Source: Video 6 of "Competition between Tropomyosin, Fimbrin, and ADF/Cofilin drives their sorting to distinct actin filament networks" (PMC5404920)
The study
The authors rebuild actin filament networks from purified proteins on a glass surface and film them by multi-colour TIRF microscopy, to test how three fission yeast actin-binding proteins affect each other's association with filaments: tropomyosin Cdc8 (binds along filaments as cables), fimbrin Fim1 (a filament bundler) and ADF/cofilin Adf1 (a filament-severing protein).

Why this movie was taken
Earlier movies combine actin with one or two of these proteins; this one has all three together. No cells are present. 1.5 µM actin from skeletal muscle (15% labelled with Alexa 488, green) assembles with 500 nM Fim1 (TMR, red), 5 µM Adf1 (Alexa 405, cyan) and 2.5 µM Cdc8 (Cy5, magenta/purple). Three panels show the same field: left, actin; middle, Fim1 and Adf1 overlaid; right, Cdc8. Brightness in each colour reports where that labelled protein is. The printed clock is in seconds, from 0 to 295, about 5 s per frame (60 frames). The caption gives a 5 µm scale bar, but none is visible in the first and last frames.

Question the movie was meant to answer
When all three proteins are present, how does the actin network develop, and where and when does each protein associate with it?

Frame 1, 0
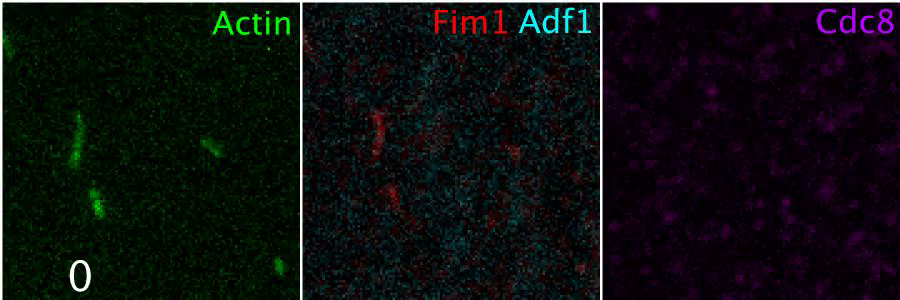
Purified actin is polymerising here with three proteins that compete for its filaments. Monomers add mainly at the barbed end, and each subunit hydrolyses its ATP and then releases phosphate as it ages. Fimbrin Fim1 crosslinks neighbouring filaments through two actin-binding domains. Tropomyosin Cdc8 binds weakly as single molecules but joins end to end into cables, so it loads cooperatively and needs some bare filament to start. ADF/cofilin Adf1 prefers aged ADP-actin, also binds cooperatively, and severs at the edges of the segments it decorates. In fission yeast, Fim1 and Adf1 act in endocytic patches, while Cdc8 is typical of the contractile ring. With no cell to place them, any sorting seen here must come from the proteins and the filaments themselves.

Assembly has only begun: a few short, separate actin filaments lie on the glass. Fim1 is already on them, tracing the longest filament and its neighbour clearly and the others faintly, so it binds single filaments before there is any visible bundle. Adf1 shows only diffuse background, which fits filaments too young to attract it, though weak binding could be lost in noise. Cdc8 shows scattered specks that do not follow the filaments, probably protein stuck to the glass, so no cable has formed.

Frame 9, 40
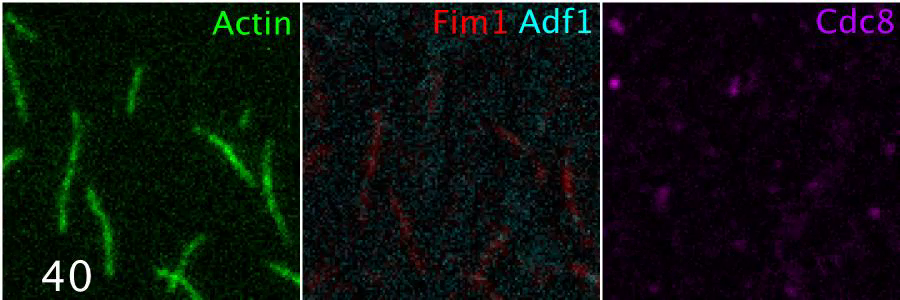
Actin is elongating mainly from one end of each filament. The two neighbouring filaments keep one tip nearly in place while the other advances steadily, roughly doubling their length, which marks the advancing tip as the probable barbed end. New filaments also start as dots and lengthen, but one appears already long within about ten seconds, too fast for growth at its neighbours' pace, so it probably landed from solution.

Fim1 extends along the growing filaments, so it loads soon after subunits are added. It is strongest on the newly arrived filament, whose bright actin may reflect two overlapped filaments, as a bundler would favour, though this is unproven.

Cdc8 has begun to bind. Several brighter foci now lie on filaments, and some persist from 35 to 40 s, including one on a young, short filament with little Fim1. These are probably short seeds for cables. Adf1 shows no enrichment and no severing is evident, consistent with young filaments or low signal.

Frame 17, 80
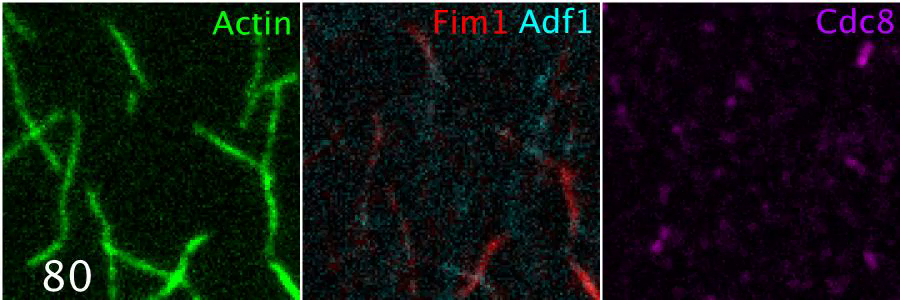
The network is passing from separate filaments to a connected one, and the proteins are starting to sort. Growing filaments meet their neighbours: the tip of one reaches the adjacent filament at about 45 s and appears to continue along it. Fim1 then strengthens below that junction and on the thick filaments near the bottom, while staying weak on lone filaments. Two-site binding in bundles probably raises its avidity.

Adf1 is now detectable, faintly, on single-filament stretches, including the arm leading into that junction, where Fim1 is weak. These older subunits have probably released phosphate. The isolated upper filament, with mixed Fim1 and Adf1 signal from about 55 s, is whole at 75 s but split at 80 s; one piece swings while a fragment stays, probably severing by Adf1.

Cdc8 remains in short segments. One persists on the longest lone filament from about 55 s, near its tip at first, while growth carries the tip beyond it. No long cable has formed.

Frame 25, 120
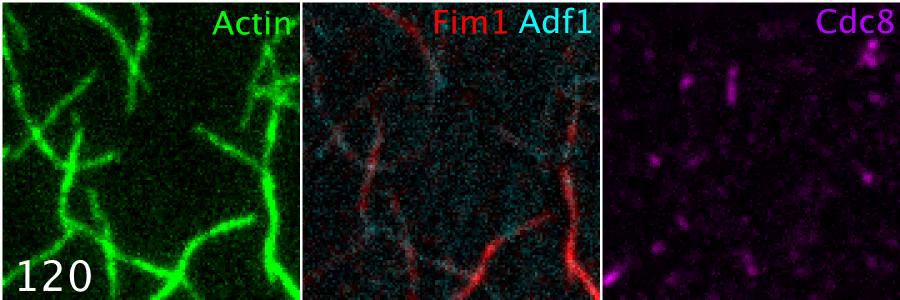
Fim1 is now consolidating bundles while Cdc8 holds only short segments elsewhere. On the right, thin actin has linked the junction bundle to the thick filament below since about 60 s. From 90 s that link thickens, and strong Fim1 advances down it to the contact by about 105 s, probably because a second filament grows alongside and gives Fim1 two to bridge. The lower curved bundle also lengthens steadily, with weaker Fim1 near its tip.

The filament that split at 80 s has rejoined by 85 s, but not simply end to end. The upper piece keeps a short spur projecting past the join to at least 115 s, so its broken end probably lies beside the fragment. That favours true severing over a brief loss of focus. Adf1 marks the upper piece down to the spur, whereas Cdc8 holds a steady segment on the fragment below from about 90 s, so the break lies near the border between them.

The same filament extends at its upper end, where Fim1 spreads. Another Cdc8 segment, near the left crossing, lasts from 100 to 115 s and then dims. Adf1 stays faint on the thin arm, which remains unbroken. Cooperative loading of Cdc8 is thus still stalled, perhaps because Fim1 and Adf1 oppose it.

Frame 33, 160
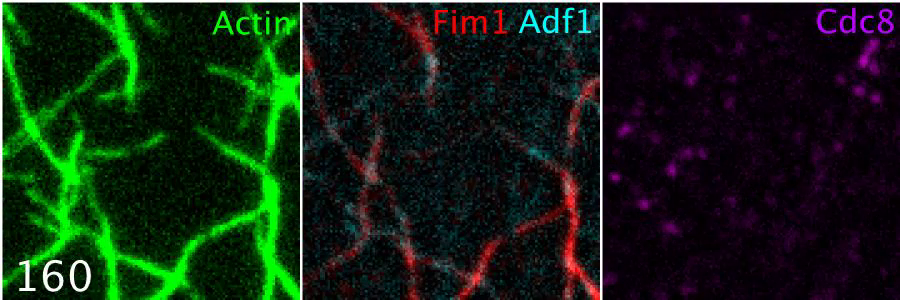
Fim1 is winning the longer stretches as filaments meet and join, and Cdc8 is losing ground. The lower curved bundle reaches the right-hand bundle by about 135 s, with Fim1 following it to the contact. Fim1 also fills the thickened upper part of the right-hand filament but skips the thinner stretch just above the arm, as expected if it needs paired filaments.

The Adf1-marked arm parts at 135–140 s. Its two ends sit offset, with Adf1 running up to the gap, and by 145 s they rejoin as a brighter stretch, about one and a half times the former actin signal. The ends therefore probably overlap side by side, which fits severing followed by bundling, although no single frame shows Adf1 making the cut.

The upper filament shows the competition best. Its Cdc8 segment persists to 135 s, fades at 140 s and has little left by 145 s, as two filaments there draw together. Fim1 and Adf1 then occupy that stretch. Displacement is plausible, since dimming this local is hard to blame on bleaching. A second Cdc8 segment, behind the tip of a thin filament growing toward it, lasts from about 120 to 140 s before weakening. Elsewhere Cdc8 is left as foci. New side filaments extend from the left crossings; without a branching factor, these probably landed or splayed from bundles.

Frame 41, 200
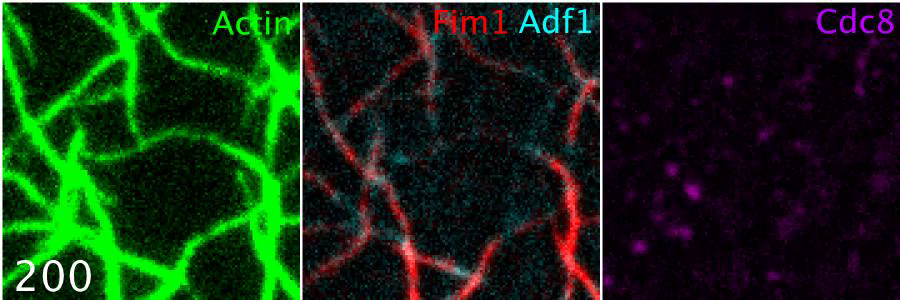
Bundling is now closing the network into loops, and Fim1 spreads wherever single filaments become paired. The arm's base was already thickened after its ends overlapped, and Fim1 starts advancing along it from the right-hand bundle by 170–175 s. The growing thin filament from the left crossing meets the arm's tip only at about 185 s and completes the span. The first advance therefore probably follows the overlapped ends, or a filament growing out of the bundle, rather than the newcomer. By 200 s Fim1 has moved farther outward, leaving Adf1 relatively stronger toward the thinner end. The right leg of the left crossing thickens similarly by 175 s, and its Fim1 becomes strong and continuous.

The upper filament's lower end also grows, reaching the new span near 200 s. With its earlier upward extension, this suggests opposite polarities within that pair.

Cdc8 makes another attempt: beads line a side filament at 175–180 s and foci dot the thin span, but most dim by 200 s. Its seeds still favour Fim1-poor filaments without becoming cables. No new severing is visible.

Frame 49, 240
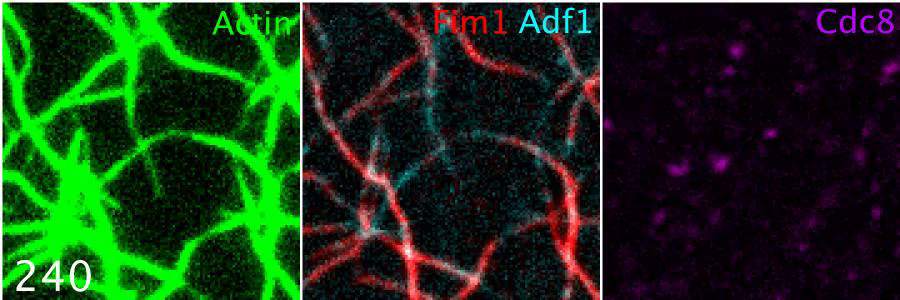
Fim1 is now sorting by how many filaments lie together, while Adf1 spreads over thin and thick actin alike. On the thin span, Fim1 advances farther from the right-hand bundle, while the left part stays Fim1-poor. That left end swings and blurs from 205 to 225 s, then by 235 s lies straight against the left crossing, where Adf1 marks it clearly. It was probably loose and partly out of the TIRF field, so the sharper Adf1 signal partly reflects its return to the glass.

The upper filament crosses the span by 215 s and keeps growing beyond it. By 240 s Adf1 lines the older stretch above the crossing, but the new tip shows little Adf1 or Fim1, as expected if Adf1 waits for phosphate release. Fim1 also strengthens along the curved upper-right filament.

Adf1 also continues onto the Fim1-rich part of the span and the other thick bundles. From thin filaments to the thickest actin, its signal rises about three- to fourfold and Fim1's about tenfold. Adf1 thus dominates thin stretches only relative to Fim1, and bundling does not exclude it.

Cdc8 forms short segments near the left crossing at 215 s and on the upper filament at 220 s, but these shrink to foci again. No lasting severing is evident.

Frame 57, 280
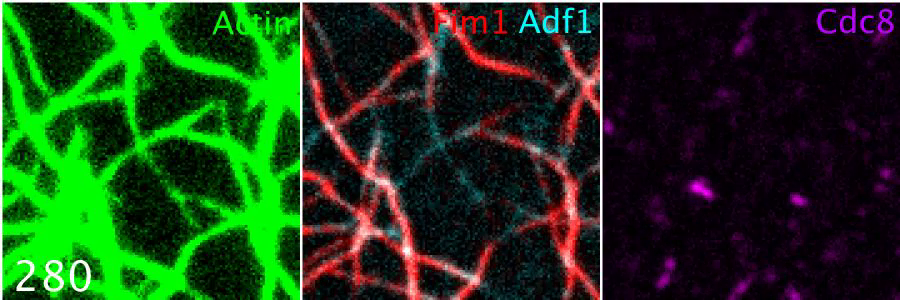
Bending stress in the curved span is released when it breaks near the tapered end of its Fim1-rich bundle, where Fim1-poor actin begins. The span is continuous at 245 s and parted at 250 s; by 255 s its left part has sprung straight past the bundle's end. Adf1 marks both sides, so the border here is mainly one of Fim1 and bundle thickness. Fim1 is reported to create boundaries that enhance Adf1 severing [PMC6557641], so severing is a good candidate, although an overlap could also have slipped apart.

Actin then repairs the gap by rebundling, as after the earlier splits. The freed piece grows at its tip, the bundle's end reaches its side by about 265 s, and they run together by 275 s as a fork. Fim1 spreads onto the rejoined part and the free branch.

The upper filament keeps growing, with Adf1 trailing onto its lengthened part, which supports age-dependent binding. A short new filament extends from the right-hand hub and meets its tip at about 265–270 s. Cdc8 brightens on this Fim1-poor newcomer from 255–260 s and persists there. It also gathers at the span's left base from 270 s, but still forms no cable.

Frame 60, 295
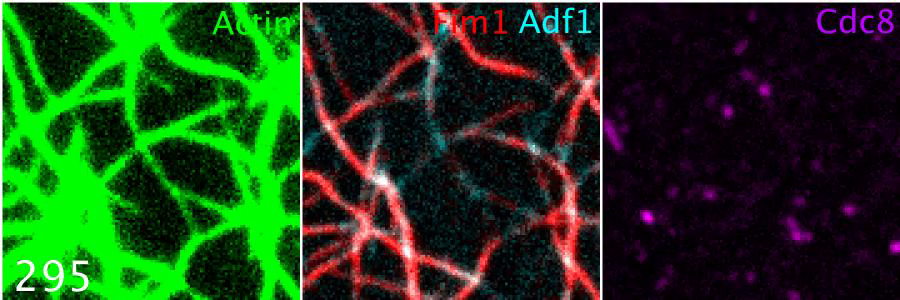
Actin keeps assembling and the repaired network holds. The freed branch lengthens past the thin filament it meets, with weak Fim1 following it. The upper filament's growing end passes the filament that came from the right-hand hub and reaches the lower curved bundle by about 290 s, leaving two strands that enclose a small triangle with the bundle. Fim1 begins to mark the hub-side strand. Short new filaments extend beside the left crossing and the upper filament, so polymerisation has not stopped.

Fim1 stays strongest on thick bundles. Adf1 marks the older part of the upper filament clearly and also many bundles, and no new severing is evident.

Cdc8 loses and gains short segments at once. The segment at the span's left base fades by 295 s, and the one on the hub-side strand dims steadily from 285 s as Fim1 appears there. A separate segment forms at 285 s near the upper filament's newly grown end and follows that end to 295 s. Cdc8 therefore seeds again on young, Fim1-poor actin but does not spread into cables, probably because Fim1 captures bundles and Adf1 occupies aging actin. This movie alone cannot separate those contributions.

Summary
Purified actin built a bundled network whose filament arrangement largely set where Fim1 and Cdc8 bound. At 0 s, short separate filaments already carried Fim1. They elongated mainly from one end, and by 80 s they had met and joined. Fim1 then strengthened where filaments ran together, probably because it can grip two at once, and by 160–200 s it traced most thick bundles. Adf1 appeared faintly on thin stretches by 60–80 s, trailed newly grown tips, as expected if it waits for phosphate release, and by 240 s marked thin filaments and bundles alike. Cdc8 bound from about 30–40 s but made only foci and short segments, one of which faded at 140–145 s as Fim1 and Adf1 occupied that stretch. Filaments parted at 80, 135 and 250 s, and each time the pieces rejoined, apparently side by side. At 295 s, actin was still assembling, Fim1 dominated the bundles, and Cdc8 had no long cables.

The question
The movie answers this partly. Actin develops from single filaments into a dense, connected bundle network (0, 80, 160, 240, 295 s), with occasional breaks repaired by bundling. Fim1 binds earliest and becomes strongest on bundles (160–295 s). Adf1 comes later and stands out on thin, older, Fim1-poor stretches, but is brighter in absolute terms on thick bundles (240 and 295 s), so Fim1 does not exclude it. Cdc8 covers at most about a tenth of the actin throughout. In a companion movie, the same Cdc8 concentration alone coats nearly all actin. In others, Cdc8 alone delays Adf1 binding, and Fim1 alone strips Cdc8 from paired filaments over minutes. Together these suggest that Fim1 and Adf1 jointly keep Cdc8 off most filaments, the synergy proposed by the same group [PMC6557641]. Because protein concentrations and labels differ between movies, this one cannot measure each share. Weak Adf1 signal and saturated actin also limit the reading.

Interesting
1. Three breaks were followed by rejoining within 5–25 s, at 80, 135 and 250 s, leaving a spur, a brighter overlap and a fork. Severing plus Fim1 bundling could thus thicken the network rather than dismantle it, as pieces also rejoin in the companion movie with only Fim1 and Adf1. Confidence is moderate that these are breaks, lower that Adf1 cut them, since overlaps could slip. Faster imaging with a non-severing Adf1 mutant would test this.

2. Cdc8 repeatedly starts short segments on young or Fim1-poor actin that then dim, as at 140–145 s and 285–295 s. Seeding may therefore succeed while spreading fails or removal wins. Confidence is moderate that segments are lost, and low on the cause. Segment lifetimes could be measured while omitting Fim1 or Adf1, or using Cdc8 with altered end-to-end binding, with bleaching controls.

3. Bundles carry both proteins. At 240 s, from thin to thickest actin, Fim1 rises about tenfold and Adf1 three- to fourfold. Adf1 may enter bundles between crosslinks, or occupy neighbouring filaments too close to resolve. Confidence is high in the overlap and low in true co-binding. Single-molecule or super-resolution imaging, with single-label controls for bleed-through, would distinguish these.

